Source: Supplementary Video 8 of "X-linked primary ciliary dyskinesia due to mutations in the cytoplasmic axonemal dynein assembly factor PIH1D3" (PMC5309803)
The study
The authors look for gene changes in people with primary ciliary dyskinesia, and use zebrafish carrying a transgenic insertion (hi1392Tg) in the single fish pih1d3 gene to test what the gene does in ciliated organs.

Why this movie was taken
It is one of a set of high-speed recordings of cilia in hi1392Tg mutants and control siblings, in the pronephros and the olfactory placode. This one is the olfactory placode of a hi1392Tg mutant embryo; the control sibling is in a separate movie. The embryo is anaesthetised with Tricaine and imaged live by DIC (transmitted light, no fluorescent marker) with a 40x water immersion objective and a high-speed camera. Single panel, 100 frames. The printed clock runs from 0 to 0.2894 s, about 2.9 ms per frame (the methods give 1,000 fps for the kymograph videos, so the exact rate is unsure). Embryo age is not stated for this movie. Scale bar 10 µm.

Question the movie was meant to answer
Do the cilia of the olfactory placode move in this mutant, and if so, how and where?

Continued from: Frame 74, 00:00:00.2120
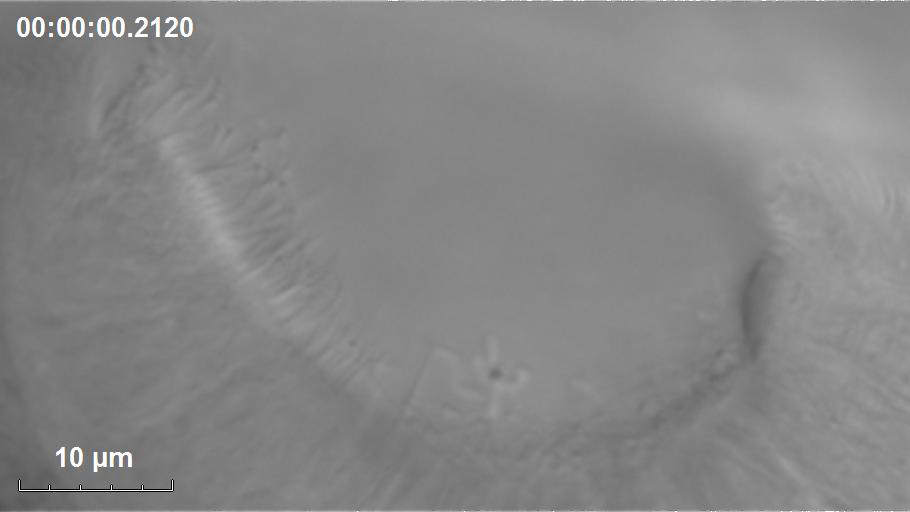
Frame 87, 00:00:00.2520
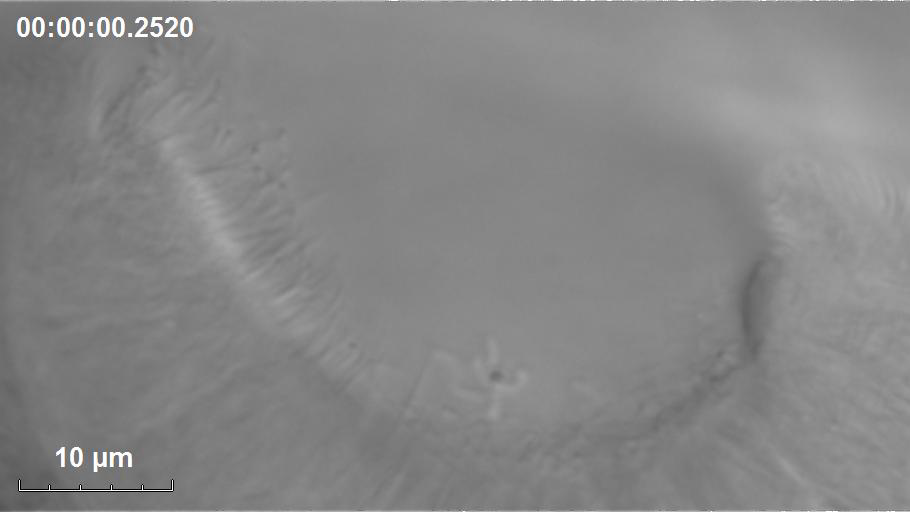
The mutant's cilia make no stroke over these 40 ms, about 0.8–1.2 cycles at 20–30 Hz. The fringe on the ciliated wall keeps its tilt and curvature at intermediate steps of 5–10 ms, so a return to the same phase cannot explain the match. About 252 ms, or 5.0–7.6 normal cycles, have now passed. In other work, zebrafish lacking the same gene, there called twister, have wholly immotile Kupffer's vesicle cilia [PMC6008050]. Human CCDC39 and CCDC40 defects, which disturb inner arms and axoneme order, instead leave stiff, flickering movement [PMC11274998]. The stillness here fits a broad loss of motors better, though DIC cannot show them.

The slender cilia and the knob's processes do not flutter either. Vigorous beating close by, even out of focus, would probably stir the fluid and rock them, so this weakly argues against it. The knob shifts by only about 0.1 µm with its processes unchanged, and slight contrast changes at the tips and apical band show no bending.

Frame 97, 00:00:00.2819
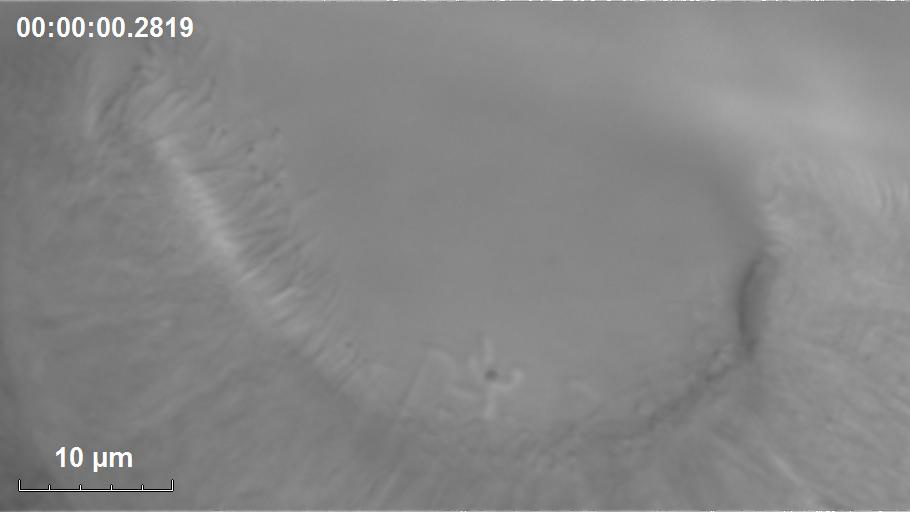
The mutant's cilia make no stroke over these 30 ms, about 0.6–0.9 of a cycle at 20–30 Hz. Two images in this interval exactly repeat ones from 242 and 247 ms and count for nothing, but in the others the slender cilia at the rim keep their curvature, and the fringe below keeps its tilt and tip pattern. The record now spans about 282 ms, or 5.6–8.5 normal cycles and about 1.4 cycles even at 5 Hz. The resolvable cilia are therefore assembled but effectively immotile, as expected if their axonemes lack working dynein. Twitches spaced further apart than this short record could still be missed, and tying the defect to the insertion depends on the control sibling.

The knob, the ciliary tips and the opposite wall shift together by about 0.3–0.4 µm toward the ciliated wall's side, so the tissue or stage is moving them passively. The knob's curved processes look slightly crisper but do not bend, probably because focus changed a little. The striations beyond the opposite wall keep their pattern about as steadily as tissue without cilia, so nothing there suggests beating.

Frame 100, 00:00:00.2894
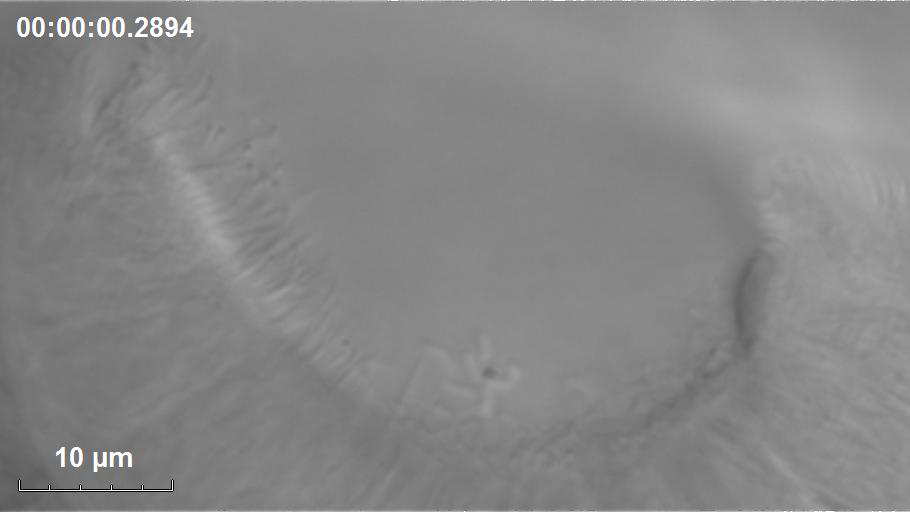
The mutant's cilia end the record as they began it, assembled but without a beat stroke. Over this last 7.5 ms, the fringe on the ciliated wall keeps its tilt and tip pattern at each 2.5 ms step. The tips, the knob near the floor and the opposite wall shift together by about 0.2–0.3 µm, continuing the passive movement. The opposite wall's dark edge keeps its curve, and the striations beyond it show no clear sweep.

By the printed clock, 289 ms covers 5.8–8.7 cycles at 20–30 Hz. The control sibling's nasal cilia make a stroke about every 20 ms on a clock with the same 2.5 ms step, so this record spans roughly 14 sibling cycles. A true rate of 1,000 fps would put the sibling's beat near 125 Hz, far above published nasal rates, so the printed clock is probably much nearer the truth. The resolvable cilia are therefore effectively immotile, probably because dynein arms were not assembled. Rare twitches would need longer recordings, and blaming the insertion would need a rescue.

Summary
The olfactory pit is a cup of epithelium around a fluid-filled lumen. In wild-type zebrafish, multiciliated cells near its rim move water past sensory neurons, driven by dynein motors that slide axonemal microtubules and bend the cilia. PIH1D3-family co-chaperones help assemble these motors in the cytoplasm. This mutant had built a dense fringe of cilia about 5 µm long along one wall by the first frame. From 0 to 289 ms, these cilia kept their tilt, curvature and tip arrangement. Where the recording is continuous, sampled tips stayed within about 0.06 µm of their place relative to their bases, so the cilia made no stroke through what would be 5.8–8.7 cycles at 20–30 Hz.

Cilia, the knob near the floor and the opposite wall instead moved together, to and fro, over a total range of about 0.8 µm. The sudden jumps between 45 and 97 ms are splices: parts of several images there repeat other moments exactly, as do two whole images near 264 and 269 ms. The continuously recorded middle of the fringe moves smoothly through the early splices.

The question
The movie answers this clearly for the resolvable cilia on the ciliated wall: they do not beat, and move only passively with their epithelium. The evenly stepped stretches from 0 to 40 ms and 145 to 180 ms rule out matches produced by returning to the same phase. In the control sibling, cilia move vigorously at both sides of the pit and, at one side, repeat a stroke about every 20 ms by the printed clock. The mutant record spans about 14 such cycles. The sibling's rhythm also makes a true rate of 1,000 fps unlikely, since it would imply beating near 125 Hz.

The opposite wall, the striations beyond it and the wisps along the floor are poorly resolved, but their patterns stay about as steady as cilia-free tissue, so no beating was found there. Stillness on the floor means little, because olfactory sensory cilia normally lack dynein arms and do not beat [PMC10810531]. Rare twitches could be missed. Loss of dynein arms is an inference, supported by the wholly immotile Kupffer's vesicle cilia of fish mutant in the same gene, called twister [PMC6008050], and by arm proteins missing from cilia of PIH1D3-knockout rats [PMC10601634]. Blaming the insertion still requires more animals and a rescue.

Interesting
The motionless cilia share a tilt. Their cells may therefore align cilia without beating, although in other multiciliated tissues flow refines this alignment. The tilt is clear, but its cause is a guess, since neighbouring tissue or pit shape could impose it. Basal-foot orientation by electron microscopy in mutants and siblings would test it.

The knob with radiating processes stays near the floor and moves with the tissue. It may be a sensory neuron's dendritic knob, suggesting that sensory endings form despite ciliary immotility. My confidence is low to moderate, as trapped material remains possible. An olfactory-neuron reporter with acetylated-tubulin staining and a focus series would decide.

The epithelium's smooth rocking takes most of the record. Zebrafish hearts at 2–5 days beat about every 0.35–0.43 s at 22 °C [PMC2291041], so a heartbeat could do this and perhaps stir fluid weakly without cilia, but stage vibration is at least as likely. Longer recordings with simultaneous heart imaging, a fixed embryo as control and tracer beads would separate these.

